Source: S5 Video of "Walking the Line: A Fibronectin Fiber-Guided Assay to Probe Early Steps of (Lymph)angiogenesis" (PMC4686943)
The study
The authors grow endothelial cells to confluence on gelatin-covered microcarrier beads, place the beads on fibronectin fibres pulled by hand from a droplet and laid on a transparent silicone sheet, and film what the cells do. They compare lymphatic endothelial cells with human umbilical vein endothelial cells (HUVEC), with or without the growth factors VEGF-A and VEGF-C.

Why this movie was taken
It is one of the example recordings of HUVEC-coated beads in contact with a fibronectin fibre. It is a single panel of phase contrast (10x objective); cells and fibre are unlabelled, so there are no colour markers. Beads and fibres were incubated together for about 6 h before filming. Whether growth factor was added here is not stated. The printed timer (hours:minutes) runs from 00:00 to 28:45 over 116 frames, about 15 min per frame if evenly spaced, although the methods give 10 min. Scale bar 50 µm.

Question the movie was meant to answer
Do cells leave the bead during the recording, and if so, how do they move relative to the fibre and to one another?

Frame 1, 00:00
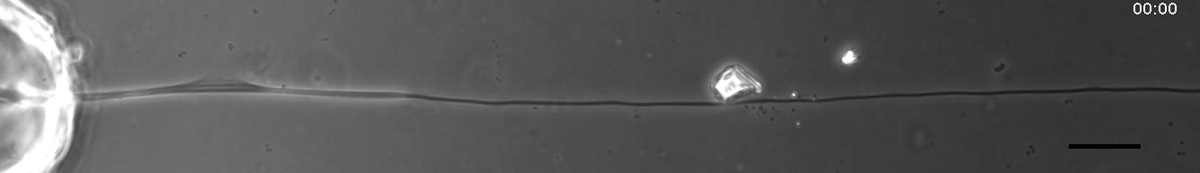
Endothelial cells line vessels as a quiet, tightly joined monolayer. To sprout, some must loosen VE-cadherin junctions, grip new matrix and migrate out, while followers may stay attached. Here that first step is reduced to a single track: a HUVEC monolayer on a gelatin-covered bead touches a fibronectin fibre, which endothelial cells are known to bind mainly through α5- and αv-class integrins (PMC4373772). Integrin engagement lets actin protrusions gain traction and actomyosin pull the cell body forward, and a fibre this narrow should confine that movement to one axis. The experiment asks whether cells leave the bead, and whether they then travel singly or as a connected chain.

After about 6 h of contact, the monolayer's bead sits at one end of the fibre, its cells hard to resolve in the bright phase halo. About 100 µm out, the fibre splays into several fine parallel strands that look like a thin, tapered spindle; separate lines are visible inside it and no cell body or halo, so this is probably fibre rather than a HUVEC that has already left. Beyond it the fibre is bare, as the smooth far stretch shows, so the whole visible track is still unoccupied. The bright angular body beside the fibre is probably debris.

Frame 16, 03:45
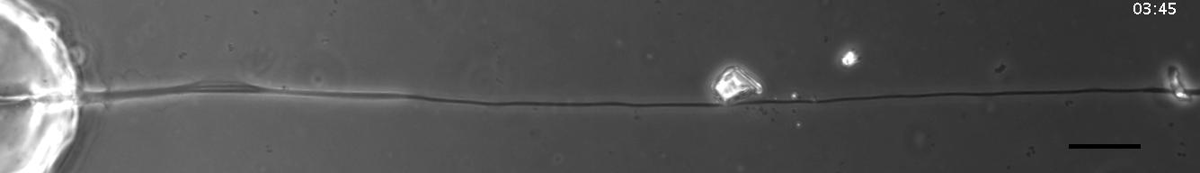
The HUVEC on the bead are active but have not clearly left it. Cell margins along the fibre beneath the bead keep changing shape, as expected if cells are extending and retracting protrusions and pulling on fibronectin while their neighbours still hold them. At 03:45 a faint fringe flanks the fibre just outside the bead edge; it may be a first lamellipodium, but must persist and advance to count as exit.

The splayed fibre strands keep their position and outline for almost four hours, as a passive part of the track should. The angular body beside the fibre has not moved either, which fits debris.

A different body enters at the far end around 02:30. By 03:45 it has moved about 10 µm toward the bead and changed from compact and bright to a bent shape. Between 03:00 and 03:15 it flips from one side of the fibre to the other while staying tied to it at one end, and a dark process lies at its base by 03:30. That suggests a small cell or cell remnant tethered to a protrusion that is still out of view, perhaps of a cell from another bead. It is not evidence of departure from this one.

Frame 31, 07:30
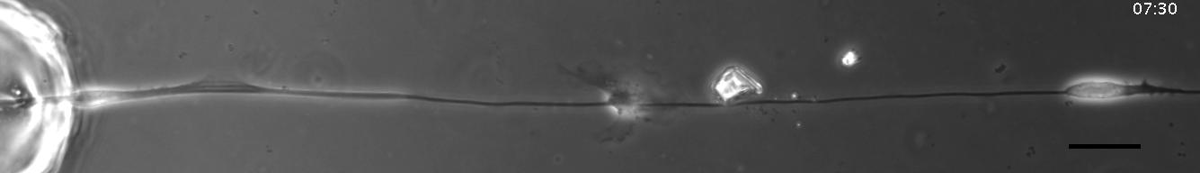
A HUVEC has now left the bead and is migrating alone along the fibre. By 04:30 its body is beyond the bead edge, and it advances about 110 µm by 06:15. The same cell then covers another 220 µm or so by 07:30, nearly tripling its pace. No cell body links it to the bead, so this is single-cell exit rather than a chain. During the fast phase its thin lamellae fan out on both sides of the fibre, so the fibre guides the cell without fully confining it. Faster adhesion turnover could explain the acceleration.

The splayed strands look unchanged after the cell has passed, which confirms they are fibre. At 07:30 a new bright extension along the fibre from the bead is probably a second cell emerging.

At the far end, a larger cell arrives along the fibre behind the small body, its process already in contact with it by 05:00. The body flips across the fibre again and again while moving with that process, so it is probably a remnant carried by this cell. It overlies the cell at 06:15–06:30 and is no longer seen at 06:45, lost, hidden or taken up. The cell rounds by 07:00, then elongates and shifts back away from the bead.

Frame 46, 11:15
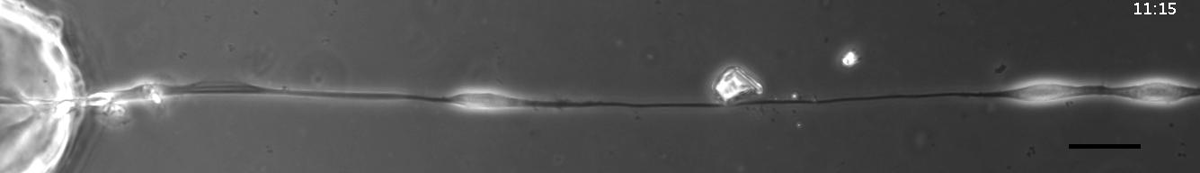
A second HUVEC has left the bead and migrates alone, so exit repeats without forming a chain. It glides as a compact spindle about 260 µm at a steady 70 µm/h, with the splayed strands reappearing behind it. Hundreds of micrometres of bare fibre separate it from the first cell, so neither cell is pulling the other.

The first cell reaches the debris at 08:00 and is past it by 08:15, then slows from about 150 to around 80 µm/h. It alternates between a spindle and broad side lamellae, the last flaring off the fibre at 09:45, and is a spindle only from 10:00. Losing the side spreading has not made it faster. A ragged, probably ruffling process leads it toward the far-end cell, which had backed away but returns by 10:30. Their processes meet, and the first cell then nearly stops, advancing only about 10 µm by 11:15. The smooth bridge between them could mean contact-inhibited locomotion, a new VE-cadherin junction, or both; whether they separate will help decide.

At the bead, bright, irregular material with rounded, vesicle-packed bodies now extends along the fibre, possibly a third cell emerging.

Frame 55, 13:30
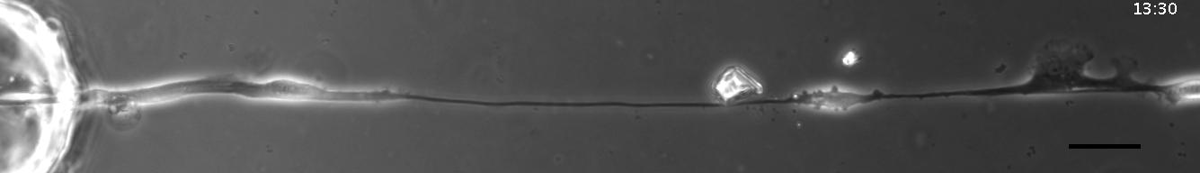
A third HUVEC has left the bead, and this exit may not be solitary. It moves onto the splayed strands by 12:00, stalls for an hour, then advances about 45 µm by 13:30. Behind it, a new thickening reaches back to the bead: either its long trailing process or a follower in contact. This is the first candidate for chain migration, and only separation or joint movement will decide.

The second cell still travels alone. It speeds up from 70 to over 100 µm/h, passes the debris around 13:00 and then becomes broader and more irregular.

The first cell stays almost still until 13:00, while the far-end cell backs away from 12:15. Separation of their bodies could be contact-inhibited locomotion, but it comes nearly two hours after the processes met; neural crest cells colliding on fibronectin lines mostly move apart within about 30 min (PMC3773336). A spell of adhesion followed by separation fits better, and a dark process still spans the gap, so a junction may persist. Broad lamellae then probe off the fibre from that process, and by 13:30 the first cell's spindle is no longer distinct. It has probably flattened, though which cell owns the largest lamella is unclear.

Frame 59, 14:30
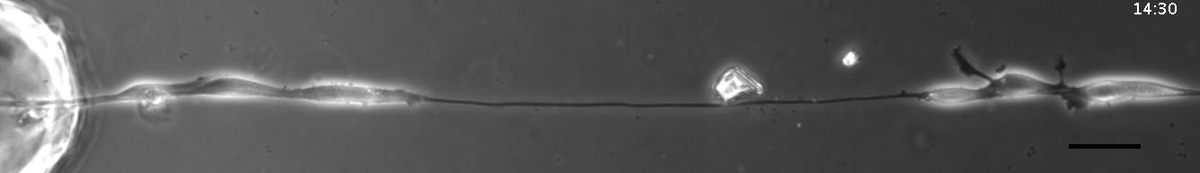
A cell that met another head-on is now moving back toward the bead, and its partner follows rather than fleeing. The lamella-bearing cell, probably the first HUVEC in reverse, shifts roughly 35–50 µm beadward. Its broad lamella breaks into narrow processes; one stays in place as the cell moves on, like a retraction fibre still anchored to the substrate. The far-end cell follows at a similar pace with its own ruffling margin in front. Reversal of one cell fits contact-inhibited locomotion, but shared movement in one direction does not need it, and identity is uncertain.

The second HUVEC meanwhile approaches at about 80 µm/h and reaches them by 14:30, a bright granule at its bead-facing tip. The lamella was already breaking up before the bodies touched, although long thin processes may have met earlier.

Near the bead, the third cell advances about 45 µm. Two separate bodies now lie behind it: one on the splayed strands, probably a fourth HUVEC following it, and another thickening nearer the bead that carries a rounded, vesicle-packed body. Both have left the bead edge by 14:30, exposing thin fibre, and both creep outward. This favours followers rather than one long trailing process.

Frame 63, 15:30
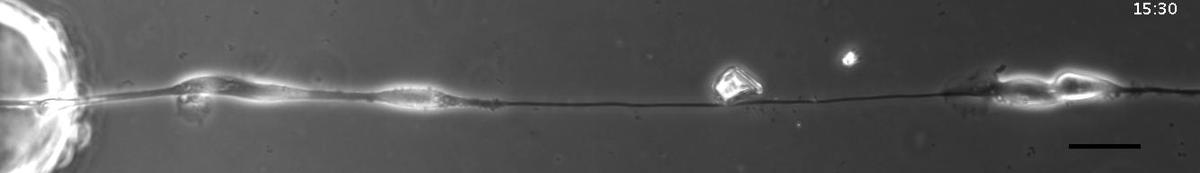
The crowded far cells contract, then one turns out toward the bead. The far-end cell's outer end retracts about 50 µm by 15:15 while its bead-facing end stays put, leaving a bright, rounded body. That end is its trailing rear, so ordinary release of rear adhesions under actomyosin tension explains it; contact-inhibited collapse would be expected at the end facing its neighbours. It re-spreads by 15:30 with no sign of division, tapering into a ruffling process away from the bead, which may be a change of polarity. Its neighbour drew in its last side process after 15:00, and a thin lamella now fans beadward. Their bodies still overlap, however, so separation is unproven. The second HUVEC and the lamella-bearing cell can no longer be told apart by outline: three bodies read as two because cells overlie one another.

Near the bead, the third HUVEC glides about 45 µm outward. The fourth follows by about 30 µm, opening the gap to about 110 µm, so it is more likely a separate follower than a trailing process, though the thickened fibre between them could still hide a contact. The thickening with the rounded cargo keeps its own place close behind the fourth.

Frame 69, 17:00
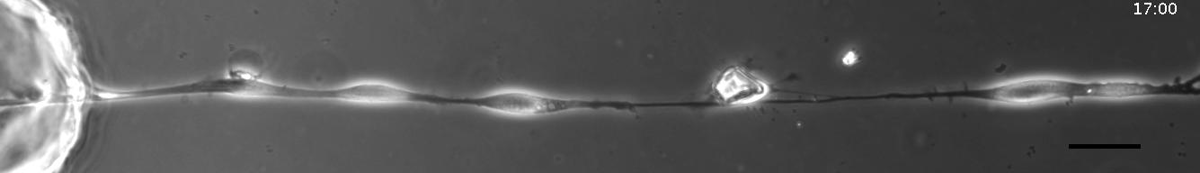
One of the crowded cells now breaks away toward the bead, leaving two overlapping bodies behind. The lamella-bearing HUVEC pushes a broad fan beadward and narrows at its rear; by 16:15 only thin, spiky process and fibre lie behind it. Its front advances about 140 µm in the first hour, then it stops at the debris; by 17:00 the lamella has collapsed into a bright margin around it, probably because the cell has adhered there and contracted. If this is the first HUVEC, it has slid past the second on its way, so contact-inhibited locomotion alone does not describe the meeting; passing is one of the known outcomes when cells collide on a line (PMC5161303). Behind it, a bright granule like the one at the second HUVEC's tip moves outward through the remaining bodies from 16:15, which suggests that cell too is passing its neighbour.

Near the bead, the third HUVEC and the fourth glide outward 70–75 µm, staying about 105 µm apart. Thickened fibre still links them, so this looks like a loose chain, with junctions unproven. The third cell's ruffling process leads, and its vesicle-rich cytoplasm and bright body follow. The rounded cargo lags with its own thickening, moving only about 30–35 µm; that thickening is possibly another cell.

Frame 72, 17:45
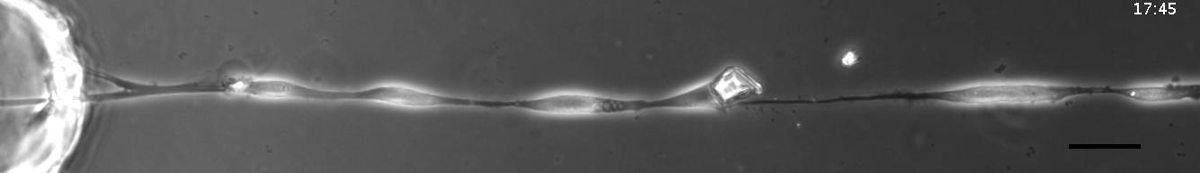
Three HUVEC now travel outward from the bead in file while another cell comes back to meet them. The third HUVEC advances about 40 µm and the fourth only about 20–25 µm, so their gap widens and the link narrows; that suggests a loose procession rather than a chain held rigidly by junctions. Behind them, the separate thickening resolves into a spindle-shaped fifth HUVEC, which shifts outward about 15–20 µm while the rounded cargo stays at its rear. From 17:15 a dark process with a curved, web-like edge also stretches from the bead onto the fibre behind the cargo, probably the next cell starting to leave.

The lamella-bearing cell has not stopped for good at the debris. By 17:15 it reappears on the bead-facing side, its thin trailing strands gone, as if its rear adhesions had released. Its tapering front now nearly meets the third cell's leading process, setting up another head-on encounter; contact is not yet certain.

The far-end body proves to be two cells: their bodies move from about 70 to 100 µm apart, still bridged by thin material. The outward one carries a bright granule at its rear, as the second HUVEC did at its bead-facing tip, so it is probably the second HUVEC still heading outward.

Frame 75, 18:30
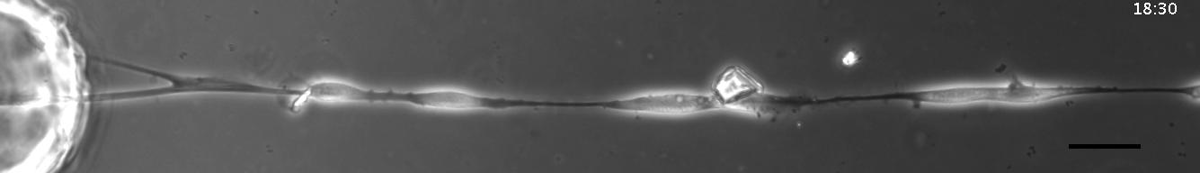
The procession is loosening: the third HUVEC pulls away from the fourth, advancing about 65 µm against about 30 µm. Its rear tapers cleanly off and leaves thin fibre where the link used to be, so traction between these two is no longer needed for movement. The fifth cell, by contrast, gains on the fourth, moving about 40 µm, half of it after 18:15, and thickened material still joins this pair. The cargo jumps about 30 µm in that same step, probably dragged at the fifth cell's rear. Behind them, the dark process from the bead lengthens: its web-like junction with the fibre shifts outward about 20–25 µm while the fibre beneath looks unchanged. This is probably a sixth HUVEC, flat on the splayed strands and still tethered to the bead by its rear.

The third cell's vesicle-rich process meets the returning lamella-bearing cell by 18:15, when dark ruffles erupt at the contact. The third cell does not stall; by 18:30 it reaches the debris, and a ragged process lies beyond it. The returning cell may have reversed, or the two may overlap.

Farther out, the granule-bearing cell, presumably the second HUVEC, moves on outward to the edge of the field, while the elongated body left behind creeps beadward and shows two swellings.

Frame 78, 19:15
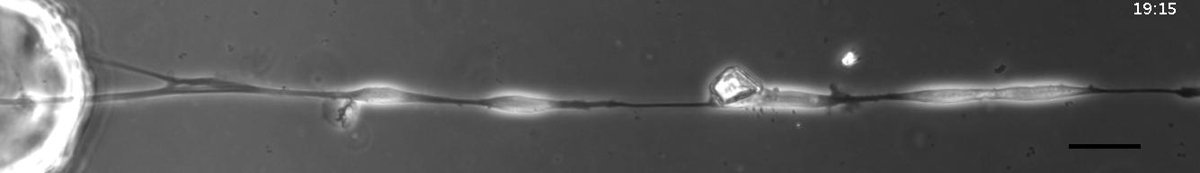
The third HUVEC draws up to the debris: its rear shortens by about 45 µm between 18:45 and 19:00 and leaves clean fibre behind. That is what adhesion release followed by actomyosin contraction would produce. Beyond the debris, a bright rounded end at 18:45 extends into a body with a dark, ruffling tip by 19:15. This could be the third cell squeezing past the obstacle, or the returning cell sent back outward by the encounter; their bodies overlap at the debris, so the movie does not decide.

The fourth cell glides about 50 µm with a long leading process. The fifth covers nearly 30 µm by 18:45, then stalls, so it no longer gains and their link lengthens and thins. Its cargo swings off the fibre and stops with it; drag is possible, but unproven. Near the bead, the dark tether of the probable sixth cell stays taut between bead and strands.

Farther out, the elongated body resolves into two spindles lying end to end, about 55 µm apart, so it held two cells all along. The granule-bearing cell stays at the field's edge, its rear just visible.

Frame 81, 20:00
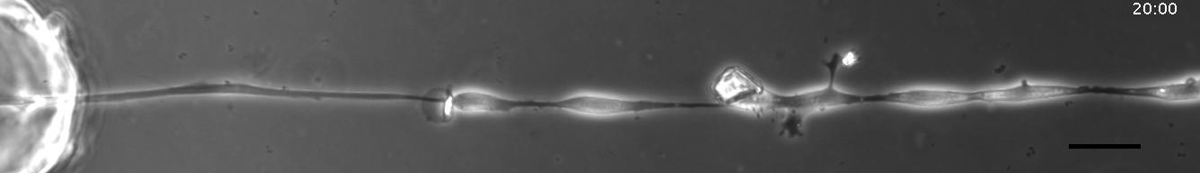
The fifth HUVEC has broken out of its stall and is closing on the fourth, so spacing in this procession is elastic. It moves only about 10 µm by 19:30, then about 25 and 30 µm per frame, while the fourth covers roughly 50 µm overall and their bodies come to lie about 80 µm apart. The rounded cargo keeps step, pressed against the fifth cell's rear, which makes drag much more likely.

Near the bead, the dark tether disappears between 19:30 and 19:45, leaving the fibre unchanged and a thickening that fills the splayed strands. The sixth HUVEC has probably released its last hold on the bead and drawn its rear in, which would complete its exit.

Whichever cell now lies beyond the debris, the third or the returning one, spreads a ruffling lamella off the fibre, then draws it into two branched side processes, probably exploring the silicone.

Farther out, the spindle pair barely moves. At the field's edge a ragged front advances beadward, followed by a body with bright granules; it emerges where the granule-bearing cell had stood, so this is probably that cell in reverse.

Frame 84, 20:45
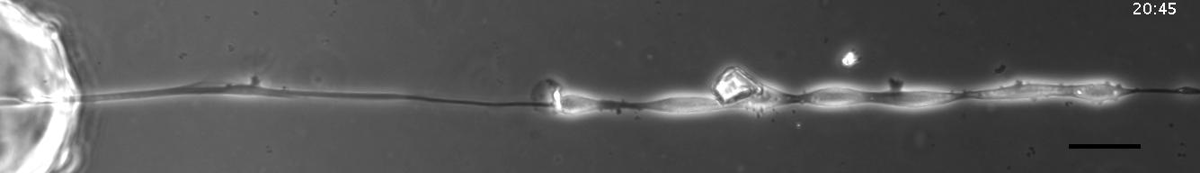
Two streams of HUVEC are converging on this fibre, and spacing tightens mainly on the far side. From the bead, the fourth and fifth cells advance about 60 and 70 µm, staying about 80 µm apart. Their matched speed fits coordinated travel, but thickened fibre still hides any junction. The rounded cargo swings from one side of the fibre to the other yet stays at the fifth cell's rear, making dragging nearly certain.

Beyond the debris, the cell withdraws its outer side process by 20:15 and the other by 20:30, then becomes a spindle on the fibre. It has probably abandoned the silicone for the stronger adhesion that fibronectin offers. A dark ruffle meets the nearest spindle, though which cell made it is unclear.

The incoming granule-bearing cell moves roughly 50 µm beadward; its rear detaches and contracts after 20:30, leaving thin fibre behind. It now abuts the spindle pair, which shifts only about 10 µm.

Near the bead, the probable sixth HUVEC stays on the splayed strands, filling part of the gaps between them and putting out small dark ruffles as it edges only a few micrometres outward.

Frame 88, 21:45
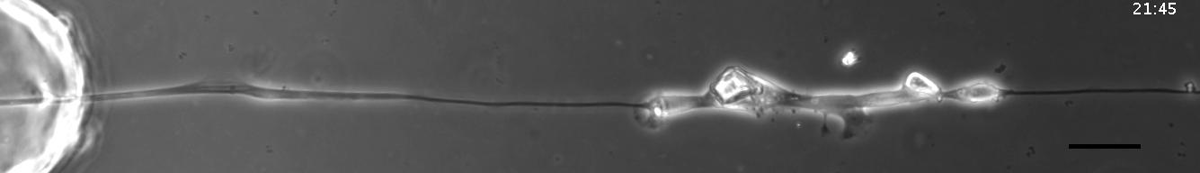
One of the far spindles has abruptly collapsed, probably by apoptosis. The outer cell of the end-to-end pair becomes a cluster of bright blebs at 21:00, drawn in about 40 µm toward its partner with bare fibre outward, then a smooth, compact body by 21:45, still stuck to the neighbouring cells. Cortical contraction tearing membrane from actin would produce such blebs; no daughter cells appear, which argues against division.

The incoming granule-bearing cell, in contact with that spindle at 20:45, is unharmed. It shifts about 70 µm beadward from 21:00 with a ruffling front and reaches the collapsed body. From the bead, the fourth HUVEC merges with the cells at the debris and the fifth advances about 65 µm, mostly after 21:15. Its cargo now shows packed vesicles, so it may itself be a dead-cell remnant.

Between the streams, crowded cells spread branched lamellae onto the silicone by 21:45, perhaps because fibre space has run out. Near the bead, the sixth HUVEC sends dark ruffles outward until 21:30; by 21:45 its thin body slides about 25 µm off the splayed strands, whose separate lines reappear behind it.

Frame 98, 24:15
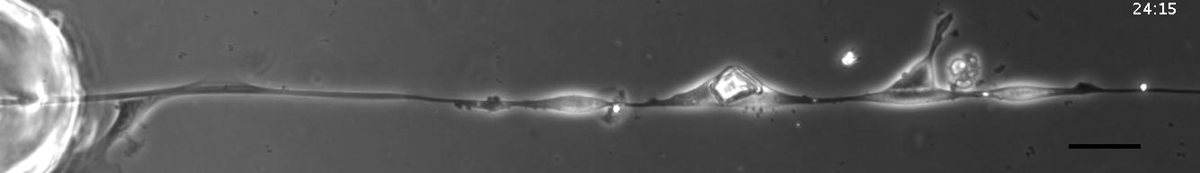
The crowded streams are now breaking apart by reversal, which fits contact-inhibited locomotion though crowding alone could do it. The fifth HUVEC reaches the cells at the debris; a process extends beadward past its cargo by 22:45–23:00, and by 23:15 a spindle, probably the fifth itself, emerges and travels back about 55 µm. The cargo becomes the trailing body again, so it is probably attached. The outer, granule-bearing cell ruffles at its former rear, then advances outward about 60 µm, mostly after 23:30. Between them, the lamella swaps sides of the fibre and shrinks to a branched stalk.

The collapsed cell becomes two-lobed, then fragments and swells into a pale, inclusion-filled sphere by 24:15; this strengthens apoptosis, probably ending in secondary necrosis.

The sixth HUVEC, free of the splayed strands, glides alone about 135 µm by 23:45, then slows and becomes dark and ruffled as the fifth returns head-on. At the bead, a new lamella spreads off the fibre from 23:45, possibly a seventh HUVEC.

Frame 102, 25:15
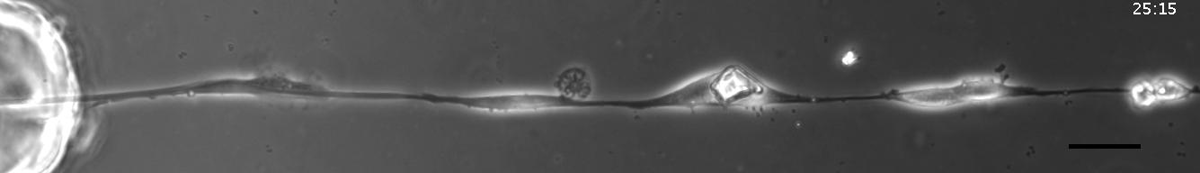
A seventh HUVEC has now left the bead. Until 24:45 it is stretched between the fibre and a long side process anchored beside the bead; by 25:00 that process is gone and its body lies compact on the fibre, then advances about 30 µm. Rear-adhesion release under actomyosin tension probably freed it, much as the sixth cell lost its tether.

At the far end, the outward-moving cell tows the dead sphere, both covering roughly 75–95 µm by 25:00. This shows how the fifth cell could have acquired its own cargo, now a swollen, vesicle-packed sphere. By 25:15 the towing cell is bright and rounded too; contraction, early death or mitotic rounding would all fit.

The cell carrying the other cargo moves about 30 µm beadward by 24:30, then stalls while processes extend both ways along the fibre. The fifth and sixth cells probably overlap here, so passage or reversal remains undecided.

Beyond the debris, the branched stalk retracts by 24:30. A ruffling lamella flares at 25:00 and collapses, leaving two overlapping bodies, one displaced outward.

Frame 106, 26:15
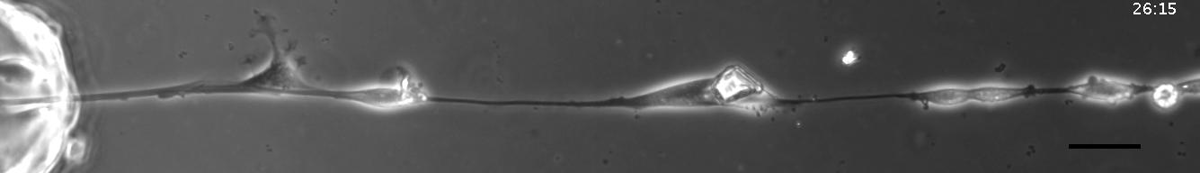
A HUVEC beyond the debris divides on the fibre: its spindle shortens to a bright lens by 25:45, two equal round bodies touch end to end at 26:00, and both flatten into linked spindles by 26:15. Mitotic rounding, cytokinesis along the fibre axis and daughter re-spreading fit well, and unlike the earlier blebbing cell this yields two spreading daughters. The fibre population can therefore grow by division as well as exit. Its former neighbour pulls outward about 80 µm behind a ruffling lamella, which collapses on nearing the dead sphere.

The towing cell's rounding was temporary: it re-elongates by 25:30 without visible division, the sphere still close to its rear.

The cargo-bearing cell breaks its stall and moves about 90 µm beadward, fastest before 25:30, leaving clean fibre. The sixth cell remains unresolved. The seventh halts and sends a branching process about 50 µm onto the silicone, perhaps because oncoming traffic blocks its track.

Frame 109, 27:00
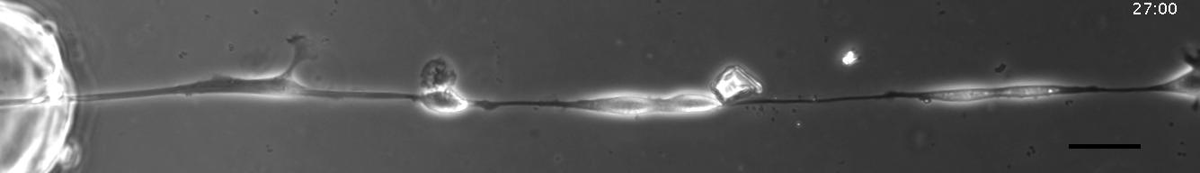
The cargo-bearing HUVEC turns back after meeting the seventh cell, probably a contact-inhibited reversal. It stays beside the seventh cell until 26:45, then its bead-facing end draws in about 45 µm by 27:00, leaving bare fibre and a compact, bright body with a dark process leading outward. Release of the adhesions that face the seventh cell, followed by actomyosin contraction, would explain this; the cargo is carried about 25 µm with it. The seventh HUVEC withdraws its longest branch from the silicone by 26:45 and creeps outward, keeping a shorter one.

At the debris, what looked like one broad cell resolves into two smooth spindles by 26:30, too quickly and without rounding to suggest division. They move beadward together, about 25–30 µm, end to end. Several cells were last seen overlapping here, among them the third, the fourth and the one that returned, so these are probably two of them.

The daughters move about 50 µm apart by 26:30, then draw close again and stretch into a thin pair, so cytokinesis has not dispersed them. Beyond them, the neighbour follows outward about 60 µm behind ruffling lamellae, after the sphere leaves the field.

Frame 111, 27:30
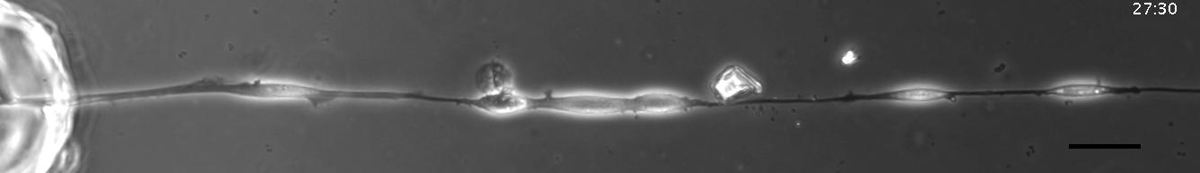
The daughter HUVECs now disperse, so division seeds the fibre with two independent migrants. Their bodies move from about 50 to 110 µm apart, mostly after 27:15, one beadward and one outward, each with a dark, probably ruffling tip facing away from its sister and only thin fibre visible between them. Mutual contact inhibition after final abscission would explain this opposed polarity, although a fine intercellular bridge could be hidden along the fibre. Their former neighbour has left the field, opening track ahead of the outward daughter.

The cargo-bearing cell sustains its reversal, travelling about 40 µm outward with the cargo in step, so the earlier contraction became true migration. It now nearly meets the two spindles, which glide about 20–25 µm beadward together behind a small ruffle, setting up another head-on encounter.

The seventh HUVEC thins its remaining side process, then withdraws it by 27:30 and becomes a spindle on the fibre, shifting only slightly outward. The retreating traffic may have freed its track, but that link is a guess.

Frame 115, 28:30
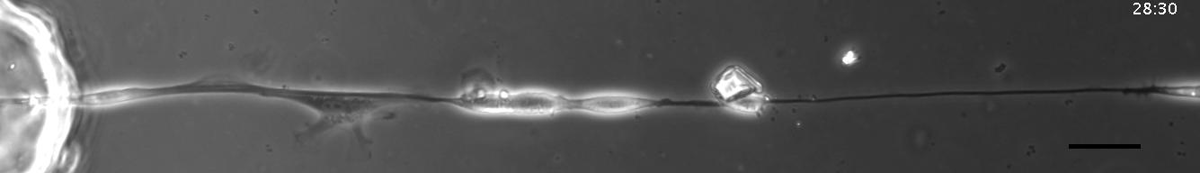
The daughter HUVECs complete their dispersal, so division has produced two independently motile cells. The beadward sister travels about 120 µm, briefly compacting at 28:00, and squeezes against the debris by 28:30. The outward sister covers at least 65 µm to the field's edge. Long, smooth bare fibre now separates them, making a persisting intercellular bridge unlikely. At the edge, a cell with a dark, ragged front returns beadward by 28:30, either that sister reversing or another arrival.

The cargo-bearing cell's outward run ends when it meets the two spindles at 27:45: a brief ruffle erupts and the bodies overlap. The spindles shift about 30–45 µm beadward, and the cargo, now paler, moves back about 20 µm, suggesting another reversal, though its owner is hidden.

The seventh HUVEC advances again, but partly leaves the fibre, spreading a fan about 40 µm onto the silicone by 28:15 that collapses into branched processes. At the bead, a new spindle-shaped thickening beside the edge is probably an eighth HUVEC emerging.

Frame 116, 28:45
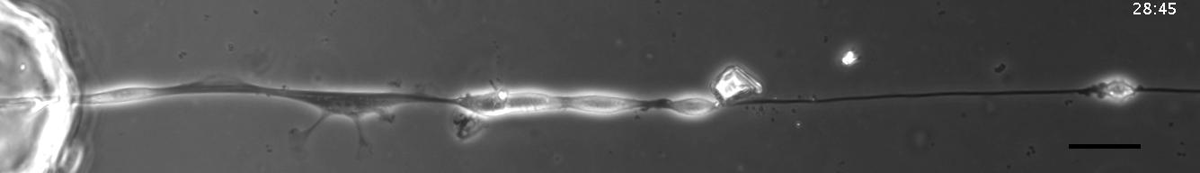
The beadward daughter HUVEC slips past the debris, leaving bare fibre on its outer side, and re-forms as a smooth spindle about 35–40 µm farther along. It now nearly abuts the two spindles across a short dark, probably ruffling stretch, so another head-on contact is beginning as the recording ends.

At the far end, the returning cell's rear comes into view as its front advances about 20 µm, leaving a compact, bright body with thin fibre behind: probably rear release and contraction. Whether it is the outward sister remains unknown. The cargo swings across the fibre and shifts about 10 µm beadward, consistent with its hidden owner's continued reversal. The seventh HUVEC's fan is now a few thin processes on the silicone, while the probable eighth barely changes.

Overall, HUVEC do leave the bead, singly or in loose files, with the fibre setting their axis and encounters often, but not always, turning them back. No lasting junction-linked chain was demonstrated.

